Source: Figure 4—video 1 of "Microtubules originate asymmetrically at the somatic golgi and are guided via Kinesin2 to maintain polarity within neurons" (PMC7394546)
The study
The authors look for sites of microtubule nucleation in larval sensory neurons, using proteins tagged with GFP at their own genes. One is Centrosomin (Cnn), which tethers γ-tubulin ring complexes to microtubule organising centres. Cnn has several isoforms; the promoter-one form (Cnn-P1) was already known from earlier work as a centrosomal protein during mitosis.

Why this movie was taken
It is a check of the new CRISPR fly line, in which GFP is inserted at the start of Cnn-P1, made in a different tissue from the neurons. A living syncytial embryo (many nuclei sharing one cytoplasm) expresses endogenously tagged GFP-Cnn-P1, with no mutant or drug treatment described. Single panel, greyscale: bright signal is GFP-Cnn-P1; nuclei, DNA and microtubules are not labelled. Each frame is a Z-projection of an epifluorescence stack, one every 20 s. The printed clock (min:s) runs from 00:00 to 10:40. Scale bar 10 µm.

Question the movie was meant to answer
Where is the tagged protein in the embryo, and how do its position and shape behave over time?

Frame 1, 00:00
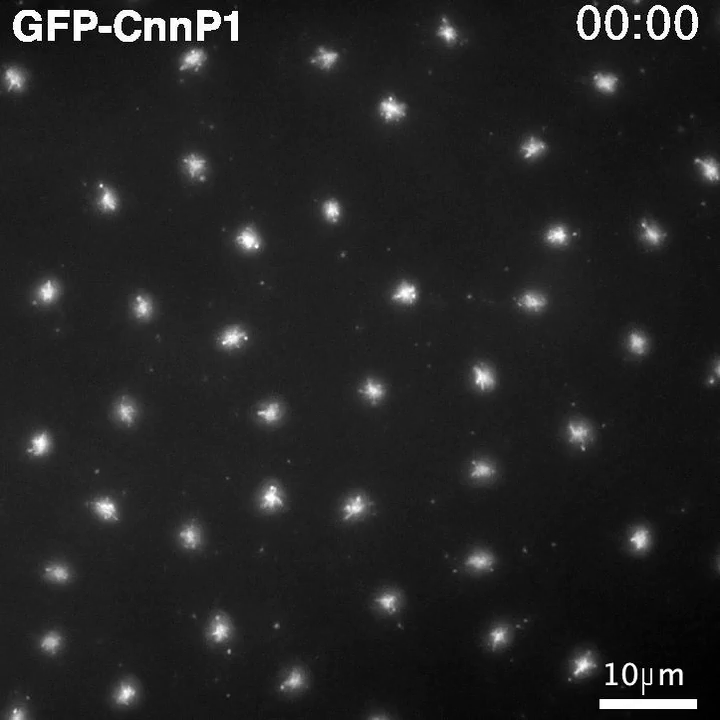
The embryo is a syncytium, in which nuclei divide in near synchrony beneath the surface of one shared cytoplasm, each served by centrosomes that organise its microtubules and spindle. A centrosome is a centriole pair wrapped in pericentriolar material. Other work shows that Cnn is laid down around the centrioles, assembles into a scaffold with the help of Polo kinase, moves slowly outward and recruits γ-tubulin complexes that nucleate microtubules. Each cycle, centrosomes enlarge, serve as spindle poles, then split and duplicate. The movie tests whether Cnn-P1 tagged at its own gene follows this behaviour.

Here GFP-Cnn-P1 is concentrated at about 45 discrete centrosomes, with little signal in the cytoplasm between them. Each scaffold is about 3 µm across and ragged, with short arms and knobs around a bright core, and small Cnn particles lie nearby. These resemble the "flares" known from fly embryos, where microtubules and motors are thought to pull Cnn outward and shed it. The centrosomes are mostly well-separated single bodies, so recently split pairs are not evident. Such open scaffolds fit interphase or early mitotic entry better than the compact poles expected at metaphase, but without labelled DNA or spindles the stage is provisional, as is which two centrosomes share a nucleus.

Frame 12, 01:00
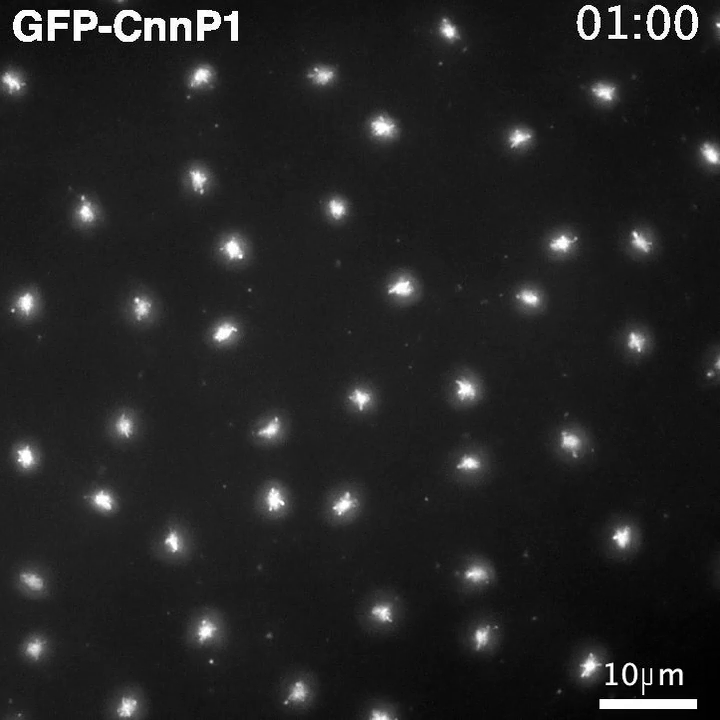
The centrosomes are sorting into spindle-pole partners that move apart. Sixteen pairs widen almost in step, from 9.5 ± 0.7 to 11.6 ± 0.4 µm in this minute, about 2 µm/min, and their spacings become more alike. That is what two poles of one nucleus do as a spindle forms, so these are probably partners, although no microtubules are labelled. In other fly embryos, dynein at the cortex helps pull the poles apart early in mitosis (PMC3069073). Centrosomes of different nuclei behave the other way, with several closing from about 9 to 7 µm because their spindles widen toward each other. These movements are larger than the small shared drift.

The Cnn scaffolds keep their arms and knobs, which change shape within 20 s while the bright core persists, as expected if microtubules tug on a flexible structure. The scaffolds are probably also still growing: signal within about 1.5 µm of the centre rises by about 15% in every centrosome followed. Their wide halos are mostly out-of-focus light, which makes the exact gain uncertain.

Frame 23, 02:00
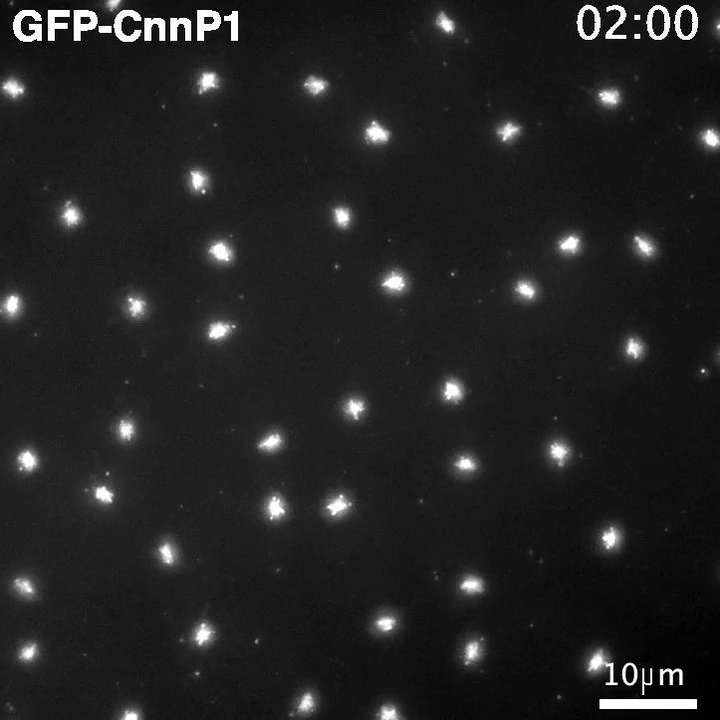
The spindle poles are still separating, but more slowly, as expected when a forming spindle approaches its metaphase length. Partner centrosomes go from 11.6 to 12.9 µm in this minute, about 1.3 µm/min against 2 µm/min before. Neighbours that draw closer, one pair from about 10.7 to 8.6 µm, belong to different spindles, so they do not show poles converging on a set spacing.

The Cnn scaffolds are becoming more compact. Many have lost long, thin arms and look like thicker clumps edged with short knobs, although a few keep projections. The halos also shrank, so focus explains part of the smaller outline, but the central signal has not fallen; it is about 20% above its starting level. Cnn is therefore being held closer to the centrioles rather than lost. In other fly embryos, removing microtubules stops flaring and lets Cnn condense (PMC11804907), so a weaker outward pull is one possible cause here. No centrosome visibly splits, and shed Cnn particles persist between them.

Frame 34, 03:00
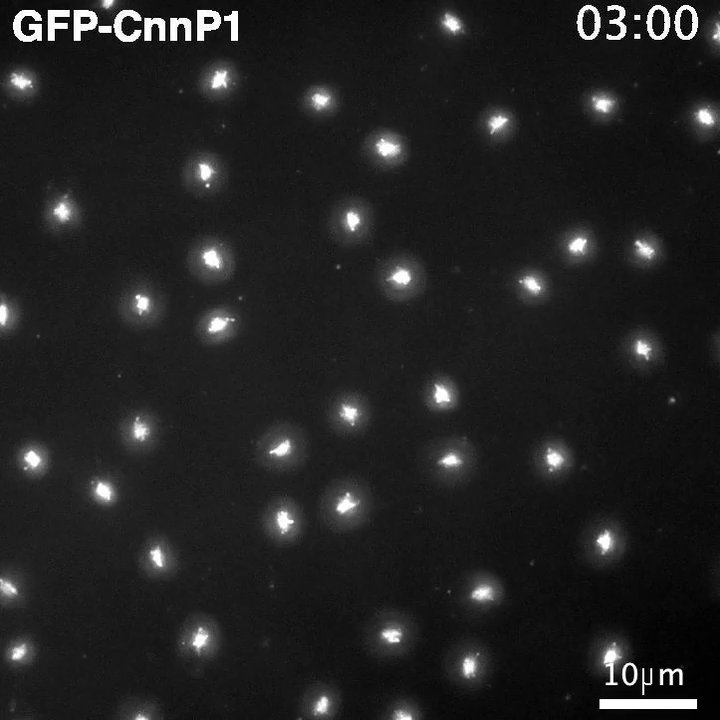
The spindles have probably reached metaphase length and begun anaphase. Partner centrosomes creep from 12.9 to 13.7 µm between 02:00 and 02:40, then jump to 14.5 µm in the last 20 s, a rise in speed from about 1.2 to over 2 µm/min across nearly all pairs. Such a change from slow to fast pole separation is how anaphase B begins in fly embryos, where sliding microtubules push the poles apart (PMC5192431), but chromosomes are unlabelled. As each spindle lengthens, its poles approach those of neighbouring spindles, one such pair going from about 8.6 to 7.6 µm.

The centrosomes remain single. Several Cnn scaffolds show a tight core with a few stubby arms, while others keep a clear spike or a neighbouring particle. Central Cnn signal is about a quarter above its starting level, with many cores saturated, so the scaffolds are at least as rich in Cnn as before. The round halos that appear within the last 20 s are a focus effect, not sudden recruitment.

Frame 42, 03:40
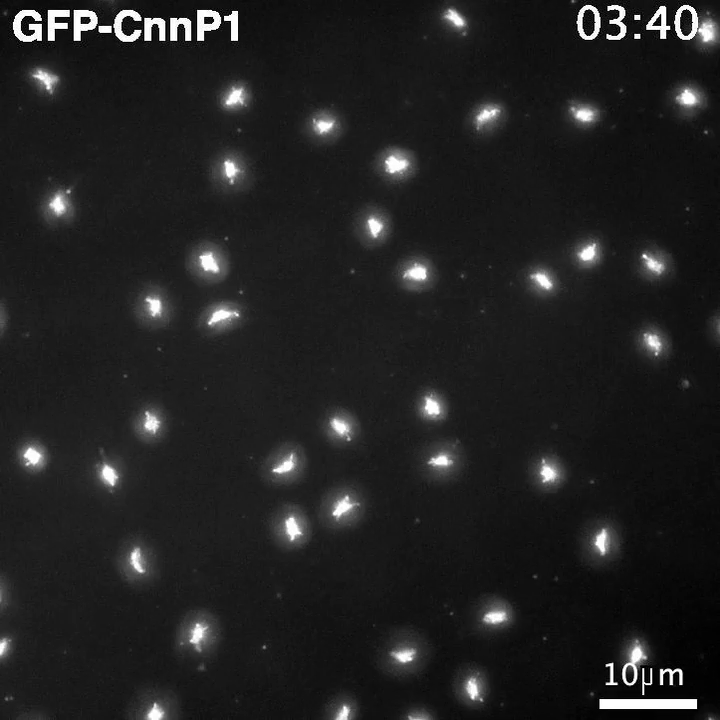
The spindles are elongating fast, which makes anaphase B the best reading. Partner centrosomes move from 14.5 to 17.0 µm in 40 s, nearly 4 µm/min and in near synchrony, about three times the rate at 02:00 to 02:40. In other fly embryos, anaphase B runs at about 6 µm/min (PMC5192431), so the speed here is of the right order though slower. Neighbours that close up (7.6 to 6.4, 6.8 to 5.7 and 10.2 to 8.3 µm) fit poles of adjacent spindles being pushed toward each other as every spindle lengthens.

The Cnn scaffolds change shape at the same time. Several have become bars or crescents up to about 3.5 µm long, one with a row of knobs and another with a thin new spike. Most elongated scaffolds lie nearly at right angles to their spindle, about 75 to 80° on average where chance would give 45°. The pole is therefore being flattened across the spindle axis, probably by astral microtubules pulling on a scaffold that still holds together. Stretching could also come from centrioles beginning to part, but no core has clearly split.

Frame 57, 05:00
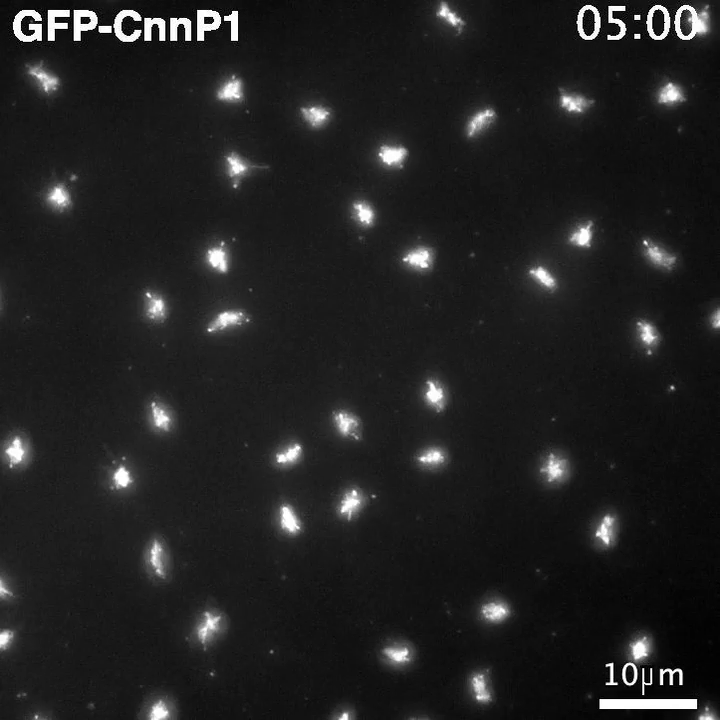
Spindle elongation ends and the poles begin to fall back. Partner centrosomes peak at about 17.6 µm around 04:00, hold to 04:20, then return to 16.4 µm by 05:00, while poles of adjacent spindles part again by about 0.5 to 1 µm (for example 5.6 to 6.6 and 6.4 to 7.3 µm). Elongation followed by recoil fits the passage from anaphase to telophase, with pushing by the central spindle ending and asters resisting one another, though no microtubules are labelled to show the cause.

The Cnn scaffolds are loosening into coarser, granular networks. Many single bright cores have given way to several knots within a broader patch, often 3 to 4 µm long, and one scaffold has sent out a thread about 3 µm long. The dim, blurred poles at 04:40 are a focus lapse, since brightness returns by 05:00. Work in worm embryos shows that phosphatase activity and microtubule pulling together take apart the pericentriolar material at mitotic exit (PMC5829501), and something similar probably starts here. A few scaffolds have two bright lumps, possibly centriole pairs beginning to separate, but none has clearly split.

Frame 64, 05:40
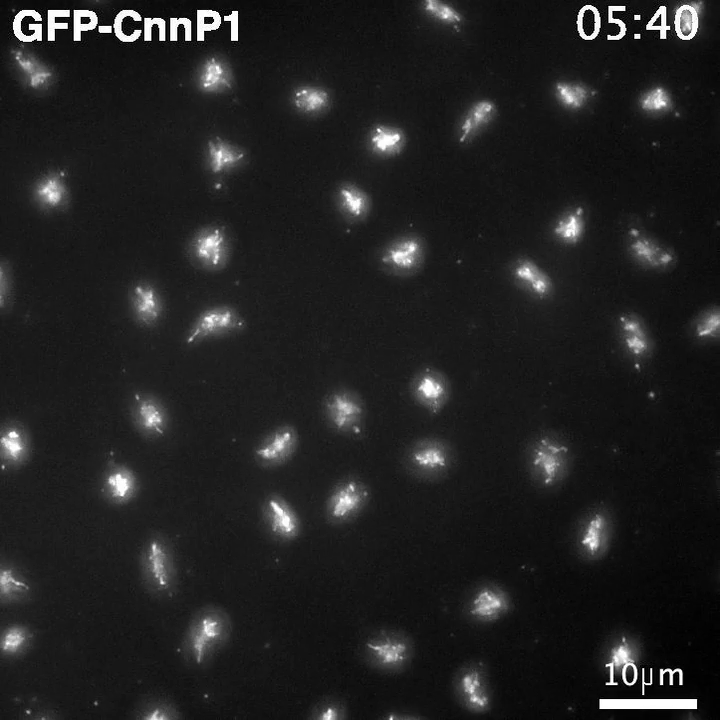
The centrosomes continue to loosen, and some are stretching along one axis, as expected if their centriole pairs are starting to part. Across the embryo, solid bright cores break up into beads and strands in a broader, dimmer patch. Signal within 1 µm of the centre falls by about 10%, but signal within about 2.3 µm does not, so Cnn is mainly being spread outward rather than lost. Halos have widened, so focus contributes, but sharp strands within them show real remodelling.

One scaffold is now a dumbbell with lumps about 2 µm apart, and two others have become strings of knots about 5 µm long. These are the best candidates so far for separating centrosomes, though Cnn still bridges the lumps. The arms remain dynamic: the earlier 3 µm thread thinned to its tip within 20 s and then shortened, while a crescent grew a new tail.

Spindle partners keep falling back toward each other, from 16.4 to 15.4 µm, so poles of neighbouring spindles part by another 0.5 to 1 µm (6.8 to 7.8 and 6.7 to 7.8 µm). Coming after rapid elongation, this makes telophase and mitotic exit the likely stage, although DNA is unlabelled.

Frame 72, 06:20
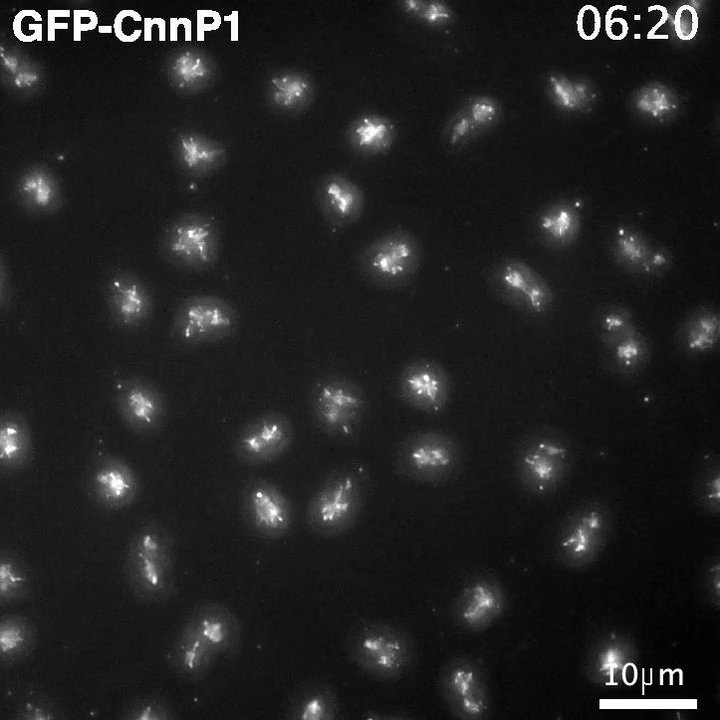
Some centrosomes are now splitting in two, so the stretching seen earlier was a prelude to separation. The clearest has become two beaded Cnn bodies about 3 µm apart with a dim gap between them, mostly within the last 20 s, and its halo has two lobes. At least two others form similar unequal pairs 3 to 3.5 µm apart, while the earlier dumbbell has lengthened from about 2 to 3 µm and keeps a Cnn bridge. Probably each lump holds one of the former centriole partners, pulled or pushed apart by microtubule motors, perhaps with cortical help, as the weakened scaffold yields.

Most other centrosomes remain single but ragged, so splitting is only roughly synchronous. Studies of fly embryos use the first detectable parting of centrosomes to mark the end of mitosis and the start of the next S phase (PMC10898259). Splitting here begins about three and a half minutes after the poles started their rapid separation, which fits that order, although centrioles and DNA are unlabelled.

Former spindle partners still drift back together, from 15.4 to 14.7 µm, on top of a shared movement of about 1 µm across the whole field, probably cytoplasmic flow or a shift of the embryo.

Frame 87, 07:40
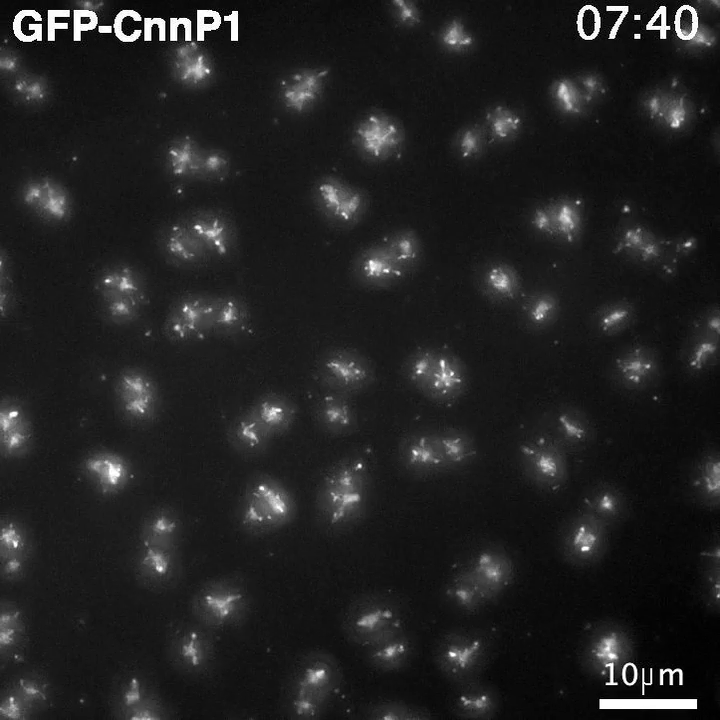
Centrosome splitting has spread through much of the embryo, turning single Cnn scaffolds into pairs that keep moving apart. The earliest pairs, including the dumbbell, have gone from about 3-3.5 to 5-5.5 µm, and the dumbbell's Cnn bridge has gone, leaving two compact bodies. Many formerly single centrosomes now form pairs 3-5 µm apart. One opened into an arc around a dim centre before resolving into two bodies, so the scaffold seems to be pulled open and then give way. Partners separate at about 1.5 to 2 µm/min, and most do so across the axis of the spindle they served, at about 65° to it on average. Bulk flow would not part them in this way; motors on microtubules, perhaps with cortical forces, are likely drivers.

The daughters are often unequal, though usually only modestly, the brighter one holding about 60% of the pair's signal, and some leave particles in the gap. Many regain radiating, knob-tipped arms, so they still behave as active scaffolds. Several centrosomes remain unsplit. Mitotic exit is now the best reading: each former pole is probably supplying the two centrosomes of a daughter nucleus, though separation alone does not show centriole duplication.

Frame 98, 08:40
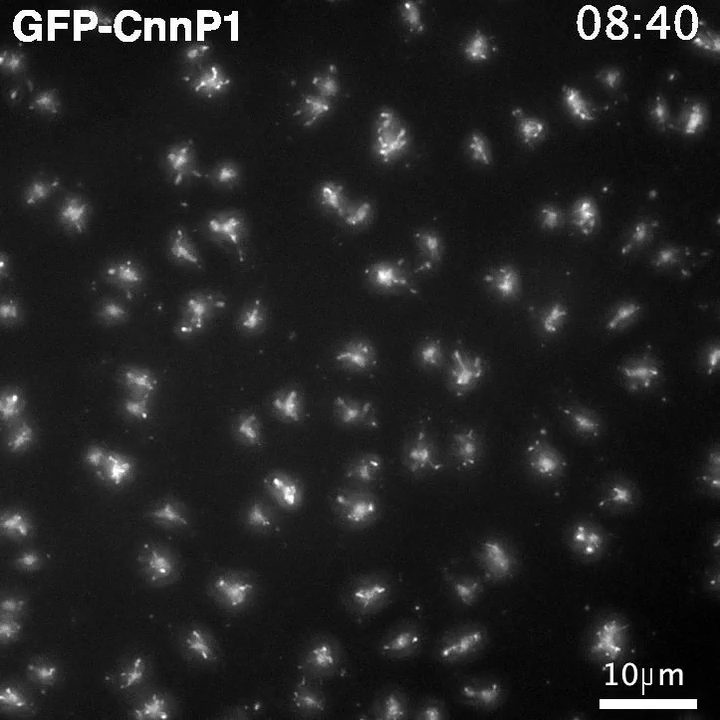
Centrosome splitting is nearly complete across the embryo, and the partners keep moving apart, probably around opposite sides of daughter nuclei that they will serve as poles in the next division. Over 80 Cnn bodies are now visible, against about 45 at the start. Pairs 3-4 µm apart a minute ago are now about 5-6 µm apart, along many different axes, so forces within each pair, probably motors on microtubules, still dominate over flow.

Late splitters show how the scaffold yields. One pair kept beaded Cnn strands between its members at 08:00; these parted as the bodies moved from about 3 to 5.5 µm, leaving tails that still point toward each other. Another centrosome has opened from a compact rosette into a ring about 5 µm long, and several others have only just become pairs about 3 µm apart.

The daughters keep branching, knob-tipped arms, fitting the flared interphase form. Halos shrink in the last 20 s, so their smaller outlines do not show Cnn loss.

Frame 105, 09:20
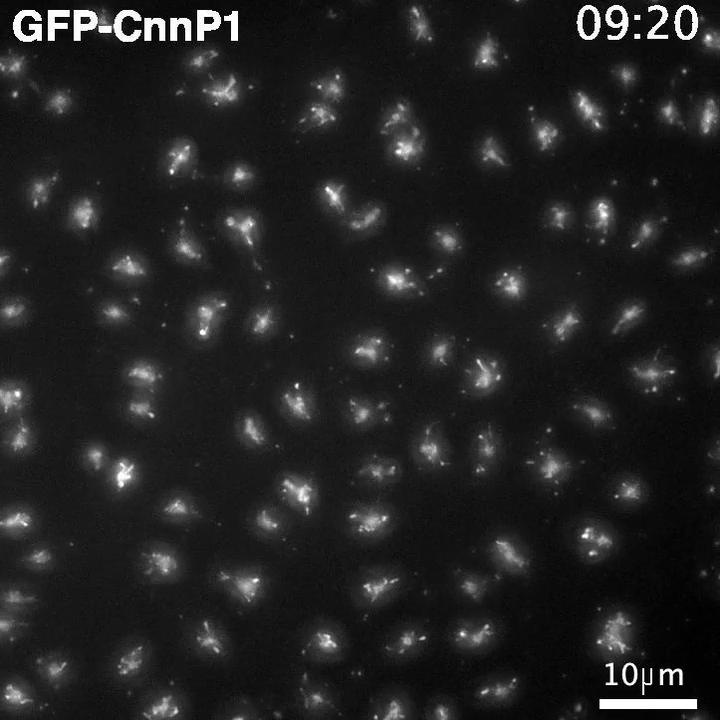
The daughter centrosomes keep moving apart, and one of the last scaffolds is being pulled open. In the ring-shaped scaffold, Cnn has gathered into two main lumps about 3.3 µm apart, while fainter side walls still join them around a dim centre. This is what a cohesive scaffold would look like if two centrioles were dragged apart inside it before it breaks. Younger pairs go from about 2.5 to 3.5 µm in 40 s, but the oldest only from about 5.9 to 6.2 µm. Separation therefore starts at about 2 µm/min and slows to roughly 0.5 µm/min once partners are near 6 µm apart, as expected if they are approaching opposite sides of unlabelled daughter nuclei, where motors on microtubules probably carry them.

Cnn is also being shed. One broken bridge leaves beads in the gap while its partner moves off as a rounder body. Elsewhere an arm lengthens within 40 s into a broken string of particles about 6 µm out, pointing away from its likely partner. So shedding is not just debris from splitting; transport along astral microtubules probably contributes, as known for flares in fly embryos (PMC4542290). A few broad, multi-knotted scaffolds remain unresolved.

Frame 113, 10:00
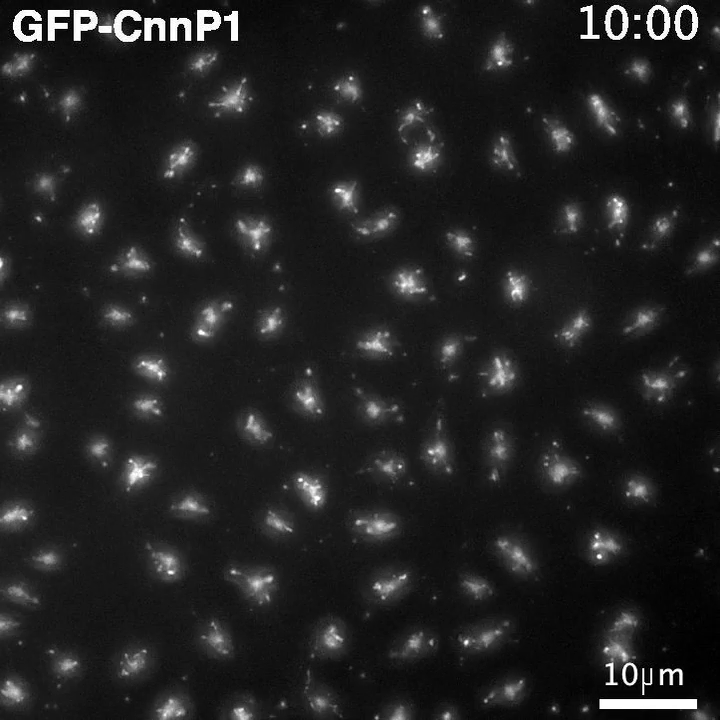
The last unsplit centrosomes are coming apart while partners that are already separated spread more slowly. The ring-shaped scaffold now has lumps about 4.2 to 4.5 µm apart, up from 3.3 µm, with thin beaded Cnn strands arching around a dim gap; its walls are thinning as it is stretched. A broad, multi-knotted scaffold has become two lobes about 3 to 3.5 µm apart. Several younger pairs widen by about 0.5 to 1.3 µm in 40 s. The oldest pairs gain less, on average from about 6.2 to 6.7 µm, although one goes from about 6.2 to 7.4 µm. Slowing is therefore the trend, with some variation, as expected if partners are nearing their final places around each nucleus.

Shedding also goes further: the 6 µm string has lost its link to its centrosome, leaving isolated particles, and bridge beads have gathered into one compact particle between their partners. Another centrosome grows a long new tail. Microtubules probably still pull on Cnn, whose granular, knob-tipped scaffolds fit interphase.

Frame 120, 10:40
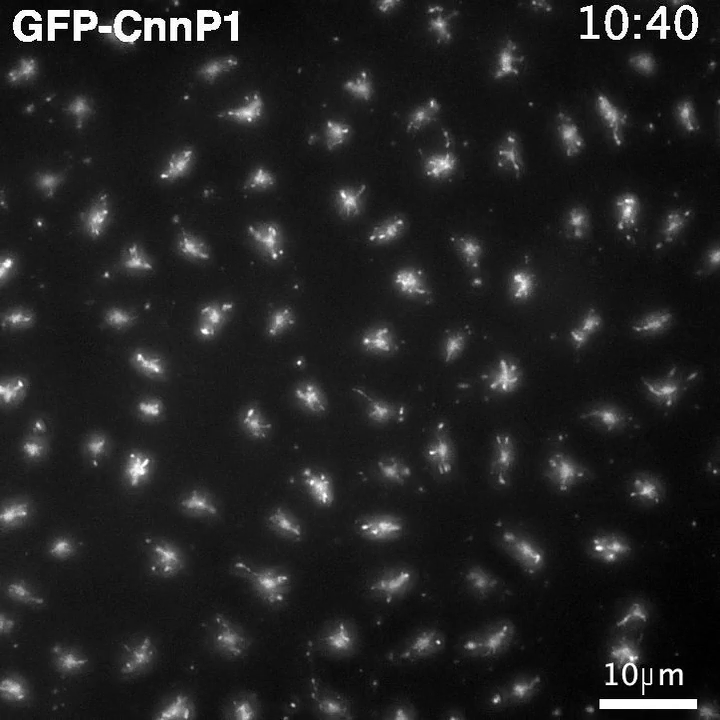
The last unsplit scaffolds are completing separation, so nearly every centrosome is now one of a pair. In the ring near the top, the Cnn lumps move from about 4.2 to 5.4 µm apart; one wall breaks first and its fragments fade or retract, while the other leaves a beaded tail on one partner. The scaffold by the scale bar widens from about 3 to 4 µm, and other young pairs from about 4.1 to 5.5 and 3.9 to 4.6 µm. Motors pulling partners apart until the weakened scaffold yields remains the likely mechanism.

The arms reach out and withdraw within tens of seconds. The long tail seen at 10:00 has shortened, a neighbour has a thin 3 µm arm, and one bead has probably detached from its centrosome. Microtubules could move Cnn this way, as known for interphase flares.

Across the movie, tagged Cnn-P1 stays on centrosomes and their shed particles through loosening, splitting and separation, as expected for the native protein, although cycle stage is only inferred.

